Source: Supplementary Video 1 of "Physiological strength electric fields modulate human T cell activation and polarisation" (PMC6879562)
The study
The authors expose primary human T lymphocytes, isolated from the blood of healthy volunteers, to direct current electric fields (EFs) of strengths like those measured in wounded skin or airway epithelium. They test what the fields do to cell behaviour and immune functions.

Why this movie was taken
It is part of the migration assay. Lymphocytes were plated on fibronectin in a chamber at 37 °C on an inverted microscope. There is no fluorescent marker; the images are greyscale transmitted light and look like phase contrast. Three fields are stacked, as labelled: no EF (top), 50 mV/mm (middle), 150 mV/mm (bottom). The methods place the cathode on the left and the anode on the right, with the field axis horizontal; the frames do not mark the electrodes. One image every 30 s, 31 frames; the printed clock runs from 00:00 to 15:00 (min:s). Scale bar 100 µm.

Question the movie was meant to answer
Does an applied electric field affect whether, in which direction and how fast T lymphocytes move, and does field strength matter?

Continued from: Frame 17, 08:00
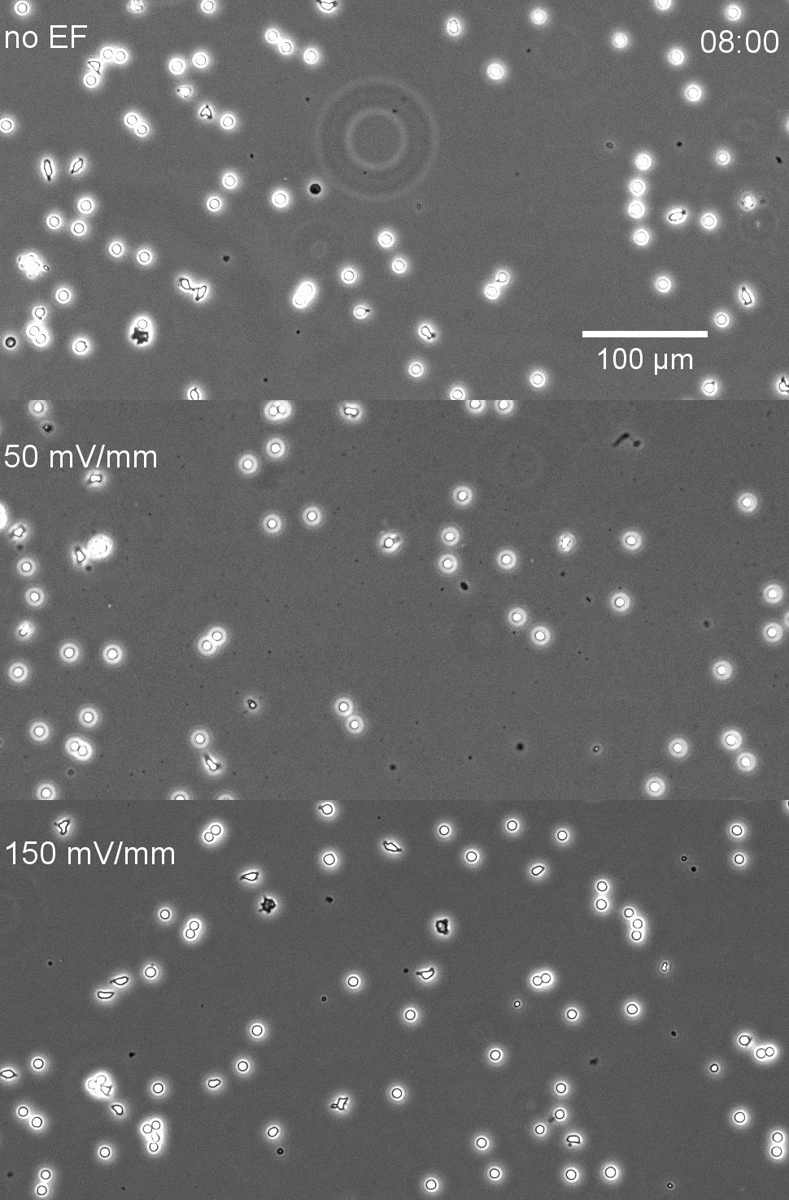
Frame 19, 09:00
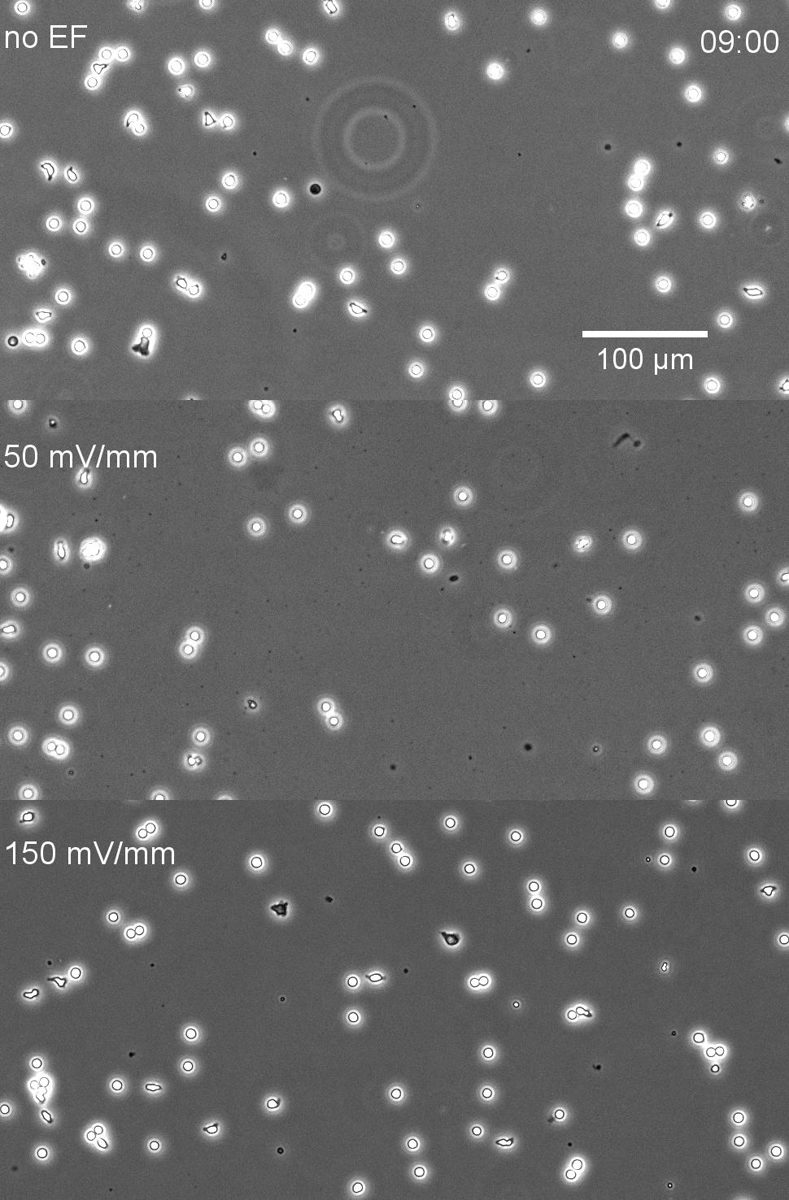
Active crawling is now visible with and without a field, at similar speeds. An elongated cell without a field shifts about 10 µm in this minute. At 50 mV/mm the irregular cell gains another 13 µm toward the anode side, and at 150 mV/mm the original ragged dark cell gains about 10 µm that way. The second ragged cell still moves obliquely, but its horizontal component has switched from cathodal to slightly anodal, so its heading is not fixed.

Passive drift remains the larger movement toward the cathode side, about 45–60 µm at 150 mV/mm and 12–17 µm at 50 mV/mm, where the pace has evened out.

Attachment and shape separate again at 150 mV/mm. A stationary irregular cell rounds up without letting go, whereas a drifting elongated cell rounds up while travelling about 55 µm. Two clumps each leave one round member behind, so anchorage probably depends on each cell's own adhesion, and cell–cell contacts give way more easily.

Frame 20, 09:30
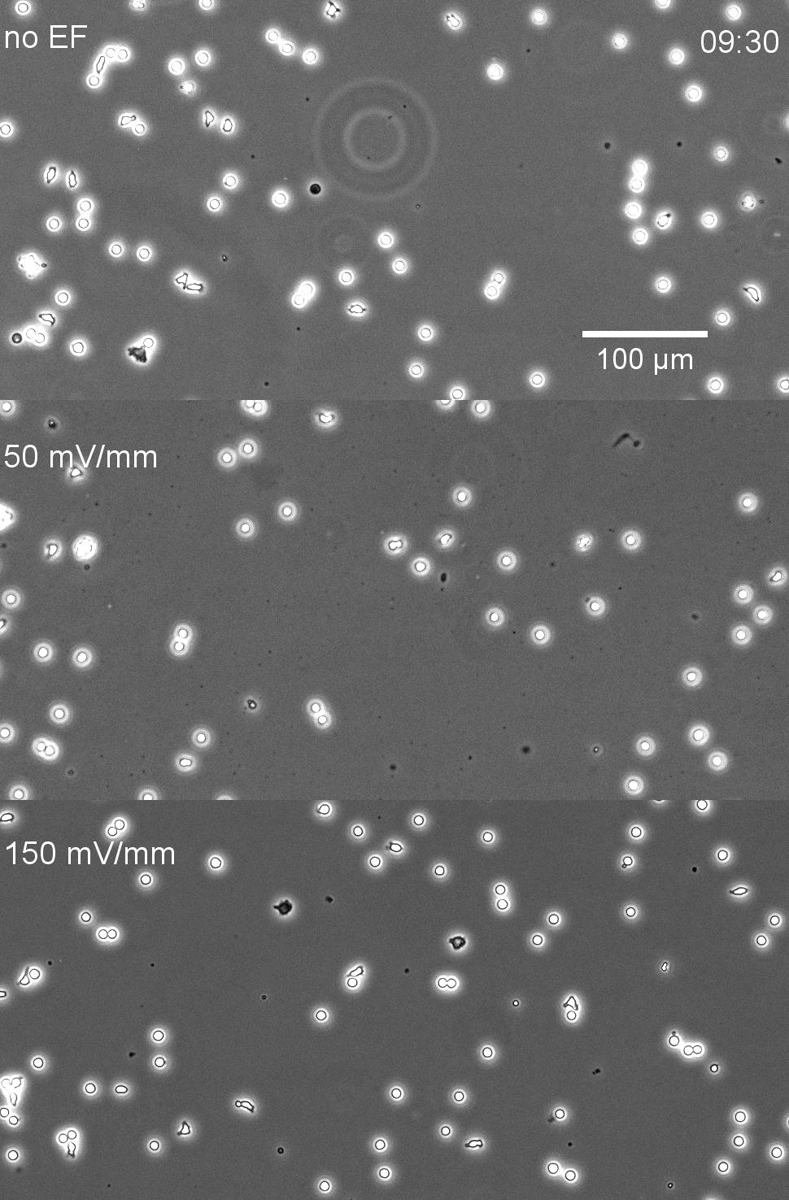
Adhesion continues to sort the cells, while mobile T cells in both fields remain in passive transport toward the cathode side. At 150 mV/mm they cover mostly 20–30 µm in this half-minute, against about 8–10 µm at 50 mV/mm, where round and irregular cells keep nearly the same pace.

Cell–cell contacts again prove weak at 150 mV/mm. One round pair splits as one member drifts about 20 µm and the other holds, and a clump leaves its small attached partner behind. A stationary round cell catches a drifting elongated one. In a dispersing trio, the member that stays put becomes irregular, so polarisation does not require release.

Both ragged dark cells at 150 mV/mm shift about 3–6 µm, mainly toward the anode side, consistent with crawling. At 50 mV/mm no irregular cell gains more than about 2 µm that way, so anodal progress is intermittent there.

Without a field, several round cells elongate and the ragged spread cell moves about 7 µm, showing that cells also remodel and shift without a field.

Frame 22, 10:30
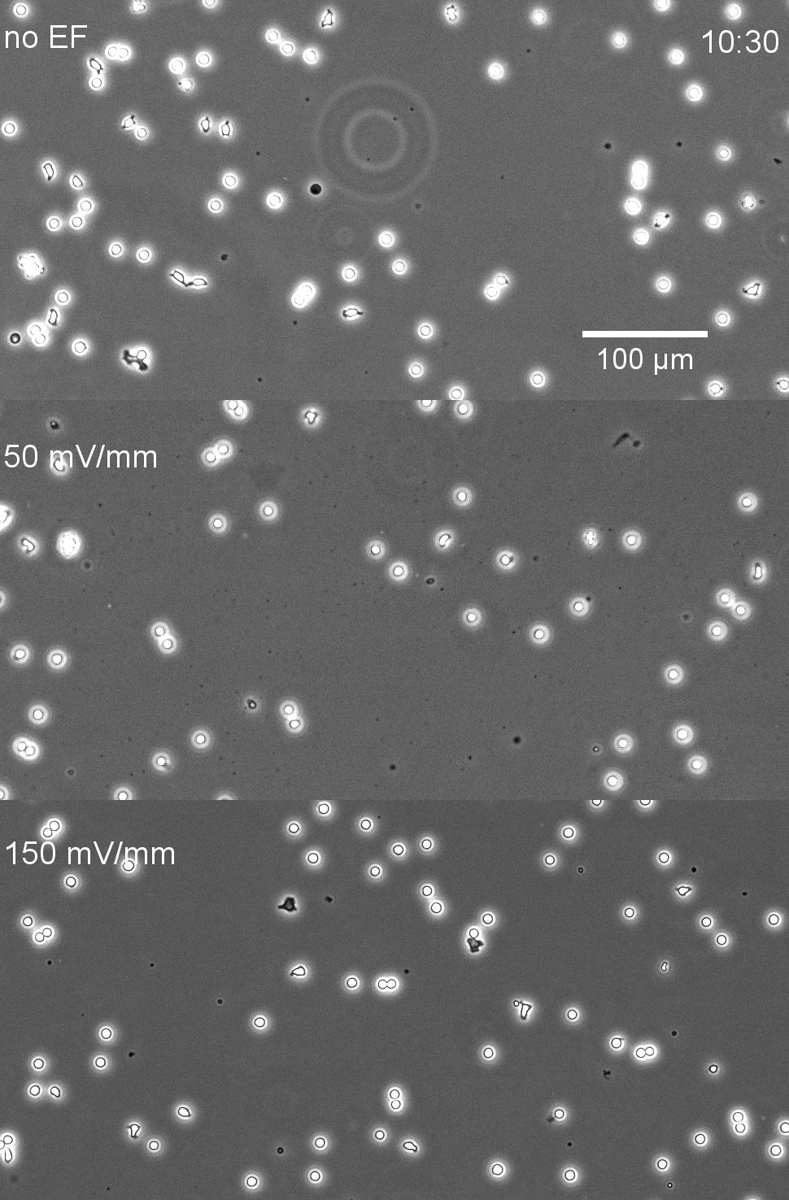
The T cells' drift toward the cathode side scales roughly with field strength. Mobile cells travel mostly 40–56 µm in this minute at 150 mV/mm and about 14–23 µm at 50 mV/mm, close to the threefold difference in field. With the stalls at 50 mV/mm gone, electro-osmosis becomes the better explanation, although a field-proportional force on the cells is not excluded. Shape still does not set the speed.

At 150 mV/mm, two irregular cells leave round partners that hold fast; one then strikes a small attached body. Fixed round cells each catch a drifting neighbour, and a drifting round cell runs into the second ragged dark cell.

That ragged cell advances about 13 µm toward the anode side, its fastest stretch, while the first gains only 3–4 µm; the irregular crawler at 50 mV/mm gains about 5 µm. All three probably crawl upstream. In other work, T cells crawl against flow when LFA-1 binds ICAM-1 but with the flow on VCAM-1, a ligand of α4β1 (PMC6527389). The coating here is fibronectin, which α4β1 also binds, so flow guidance is possible but not predicted by those results.

Without a field, two touching irregular cells stretch out and a dark ragged cell extends, with little net displacement.

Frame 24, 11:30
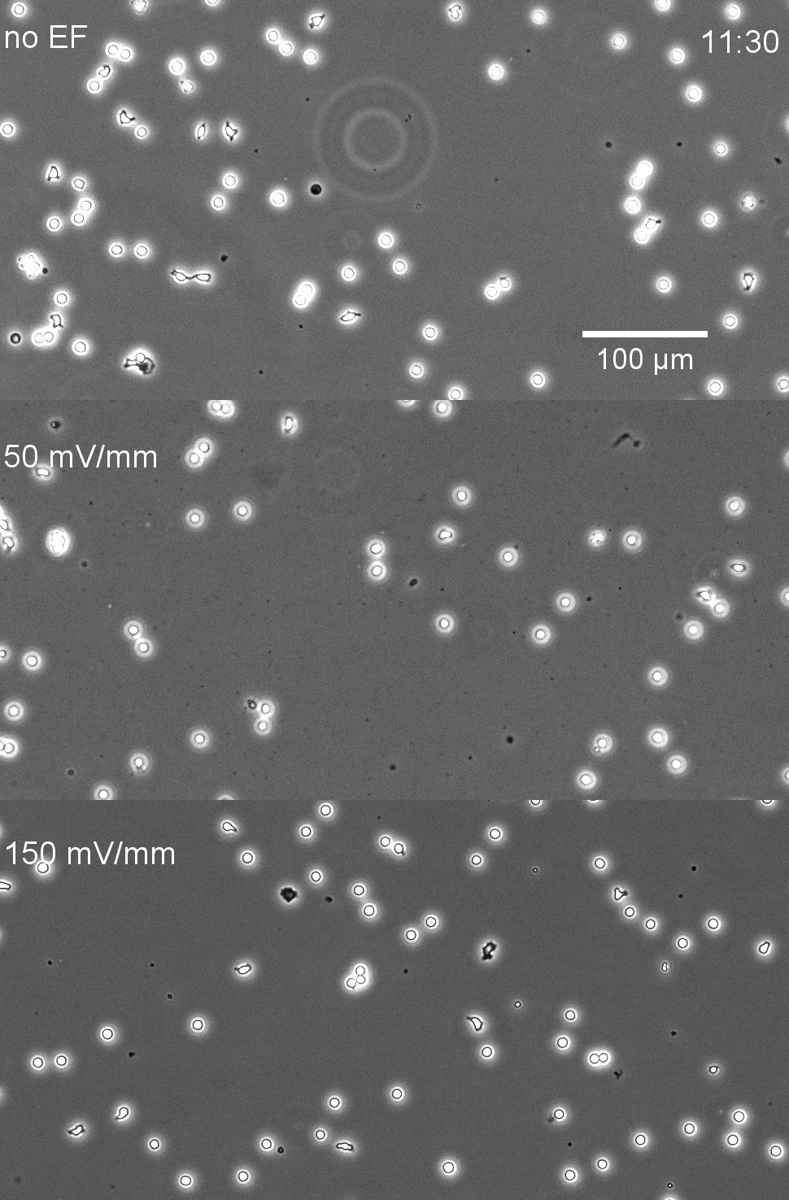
The two ragged dark T cells now part ways, which weakens the idea that crawling cells consistently head toward the anode side. The second gains another 11–12 µm that way in two even steps after a round cell detaches from it, whereas the first moves about 8 µm almost perpendicular to the field. Both are probably crawling, but neither field nor flow imposes a fixed heading.

Passive drift stays even, about 35–55 µm at 150 mV/mm and mostly 10–22 µm at 50 mV/mm, still roughly proportional to field strength. At 50 mV/mm, a round cell becomes irregular while keeping its partner's pace.

Contacts can also stop drift. At 150 mV/mm, a drifting pair hits a fixed round cell and pivots around it without escaping, while another pair splits and one member travels about 50 µm.

Without a field, irregular cells shift about 4–10 µm in different directions, and one reaches a round neighbour, so active movement needs no field.

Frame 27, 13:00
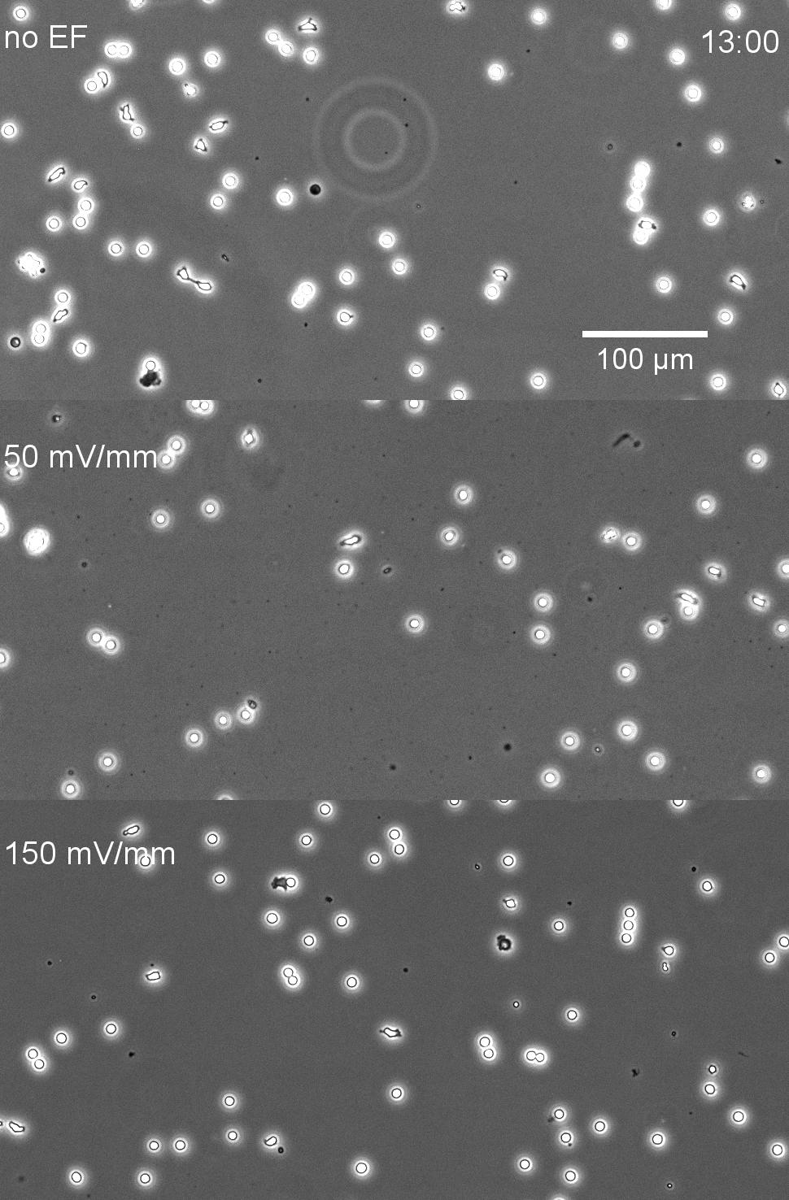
Active crawling reaches similar speeds with and without a field. Without one, the ragged cell flattens again and shifts about 12 µm with a round partner, while two irregular cells each move about 12 µm in different directions. At 150 mV/mm, one ragged dark cell gains about 12 µm toward the anode side, stretching out and then retracting into a compact form, probably through actin-driven protrusion and myosin contraction. The other moves mainly across the field and slightly cathodally. At 50 mV/mm the irregular crawler gains a further 8 µm toward the anode side, so progress that way is common among these few cells but not a rule.

Passive drift stays even, mostly 57–81 µm at 150 mV/mm and 20–33 µm at 50 mV/mm, still near the threefold field ratio. A round cell elongates at 50 mV/mm without outpacing its partner.

Anchored cells act as temporary obstacles at 150 mV/mm. The pair pivoting around a fixed cell now escapes together; another fixed round cell catches two drifting ones. An irregular cell rounds up yet holds its place.

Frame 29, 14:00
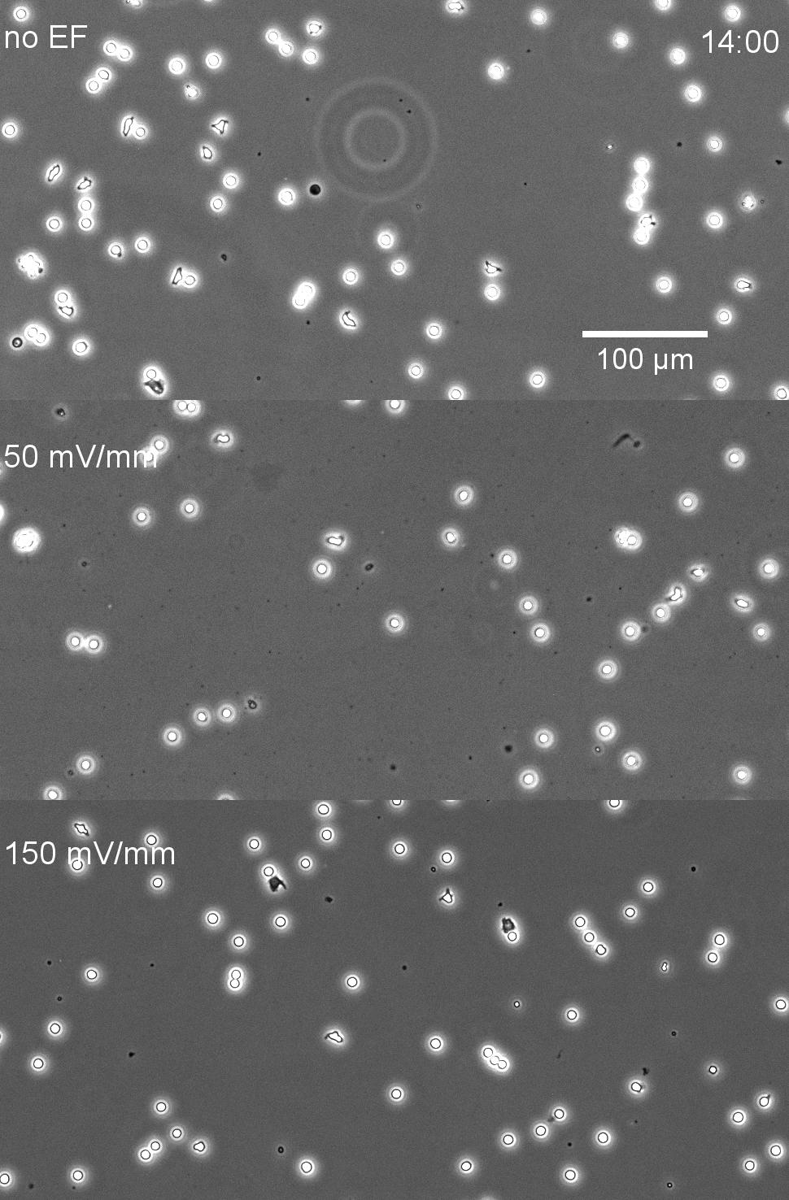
Both ragged dark cells at 150 mV/mm again fail to share a heading, and one has changed course. The compact one, which had just advanced toward the anode side, crawls about 15 µm almost straight across the field in two even steps and catches a drifting round cell. The other barely shifts while its round partner swings around it from the upstream to the downstream side, as flow would turn a tethered cell.

Passive drift holds the threefold field ratio, about 40–60 µm at 150 mV/mm and mostly 12–20 µm at 50 mV/mm. One irregular cell rounds up without slowing at 150 mV/mm. Anchorage still sorts neighbours there: two pairs and a trio each leave one member behind, and one of these anchored cells then stops an arriving pair.

At 50 mV/mm, an irregular cell moves about 10 µm toward the anode side until it meets a fixed round cell. Without a field, one irregular cell shifts about 11 µm to its neighbour, and a stretched pair draws together as one member rounds up, probably by actomyosin contraction.

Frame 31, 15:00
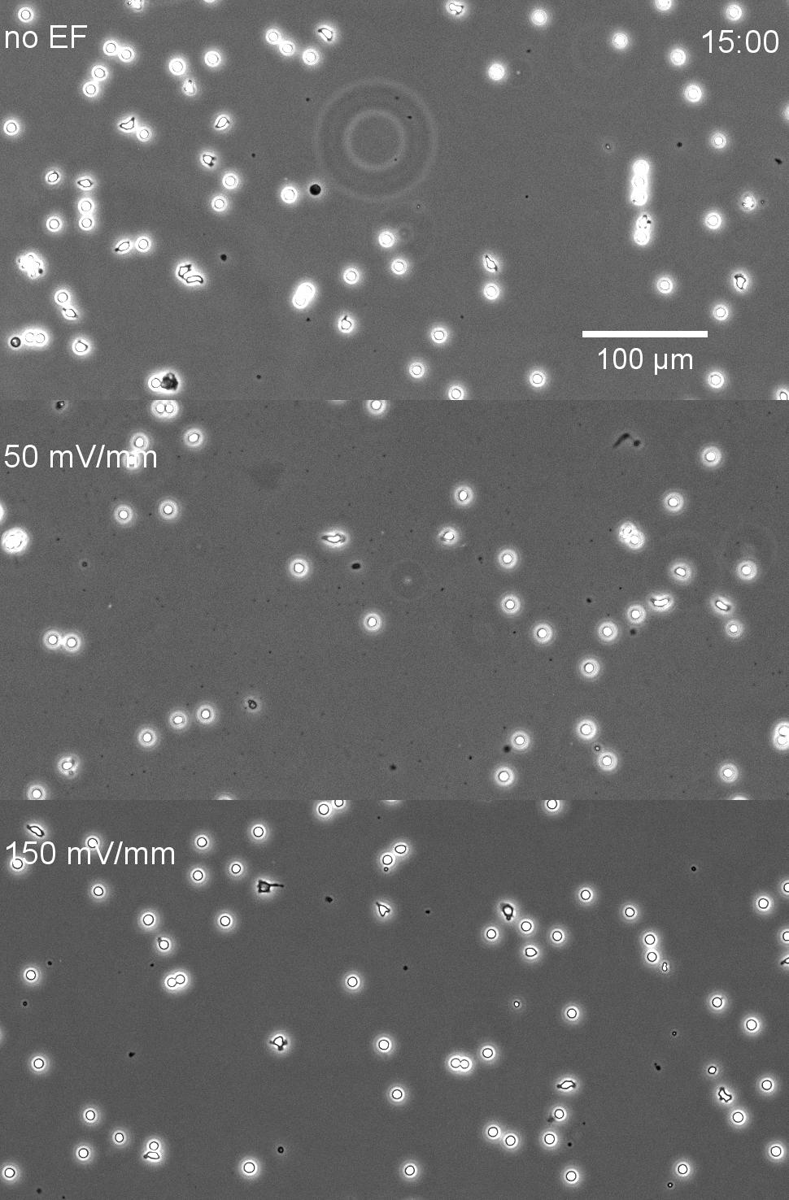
Passive transport toward the cathode side remains dominant to the end and still tracks field strength: freely moving T cells cover about 40–58 µm at 150 mV/mm and 13–24 µm at 50 mV/mm. At 50 mV/mm two irregular cells round up without slowing, whereas an elongated cell stops drifting while its round neighbour travels on about 18 µm. That cell has probably gained adhesion, so grip rather than shape alone sets the pace.

Both ragged dark cells at 150 mV/mm lose their round partners. One shifts about 8 µm toward the cathode side, trailing a thin process toward the anode, probably a retracting tail or an adhesion pulled out by flow. The other moves about 11 µm across the field, mostly in the second half-minute. Nearby, an anchored cell keeps hold while a pair swings around it and drifts away.

Without a field, the ragged cell and an elongating cell each shift about 10 µm. Field strength therefore clearly affects transport here, but the few evident crawlers keep changing heading and none crawls steadily toward the cathode, so they do not show cathodal electrotaxis; drift could mask weaker guidance in the others.

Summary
T cells here are governed by two partly independent properties: how tightly each grips fibronectin, and whether its actomyosin cortex breaks symmetry to crawl. Most begin round (00:00). Without a field, cells repeatedly elongate, spread and round up, and a few crawl about 10–12 µm in a minute in varied directions, while many round cells hardly move.

In both fields, loosely held cells travel toward the cathode side from the first minute. At 50 mV/mm an early surge (about 80 µm by 01:00) gives way to stalls and surges until about 08:00, then steadier drift of 10–24 µm/min. At 150 mV/mm the drift is nearly constant, about 40–57 µm/min with a median of 47–50, from start to end. Round, irregular, clumped and probably dead cells all drift, which points to fluid-like transport, probably including electro-osmosis. Anchored cells stay, catching and releasing passing neighbours, although one anchored clump breaks loose just after 06:00. A few irregular or ragged, spread cells resist the drift and crawl, for minutes at a time, against it.

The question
Partly. The movie clearly shows that fields affect movement, that it is mainly toward the cathode side, and that it is faster at 150 than at 50 mV/mm: compare the near-stationary no-field cells with both fields at 03:30, 08:00, 10:30 and 15:00. From about 08:00 the speed ratio is roughly the threefold field ratio, although 50 mV/mm was faster in the first minute.

It does not show that this is cathodal crawling. Round cells without visible fronts drift as fast as irregular ones at 150 mV/mm, and 50 mV/mm has shared stalls (05:30, 07:00). A weaker active response could be hidden beneath the drift. There is one field per condition, and no polarity reversal.

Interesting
1. Some round cells at 150 mV/mm hold their positions throughout while similar neighbours drift past. Integrin activation or memory state may differ between them. The heterogeneity is clear, its cause a guess. Test by blocking β1 integrins, adding manganese, or sorting naive and memory cells.

2. Three crawlers in the fields make long runs toward the anode side, against the drift. At 150 mV/mm one ragged cell gains about 80 µm by 10:30, then turns and gives back about 20. A second first slips about 80 µm toward the cathode side, then from 08:00 regains about 50. At 50 mV/mm an irregular cell gains about 80 µm between 04:30 and 14:00. This could be upstream crawling guided by flow, anodal electrotaxis, or chance; a ragged no-field cell shifts about 60 µm the same way, and as far across it. Known upstream crawling needs LFA-1 on ICAM-1 (PMC6527389), which fibronectin does not supply. They may be activated T cells or contaminating monocytes. Crawling is likely, guidance uncertain. Test with CD3/CD14 staining, flow without a field, α4β1, α5β1 or LFA-1 blockade, and polarity reversal.

3. Cells change shape without changing attachment: some round up yet hold, others round up mid-drift at unchanged speed. The link is not absent, since at 50 mV/mm an elongated cell stops while its round neighbour drifts on (15:00). Polarity and adhesion may be separately regulated but coupled at times. Moderately sure. Test by combining actin and integrin imaging with myosin inhibition, using beads and fixed cells to subtract passive drift.

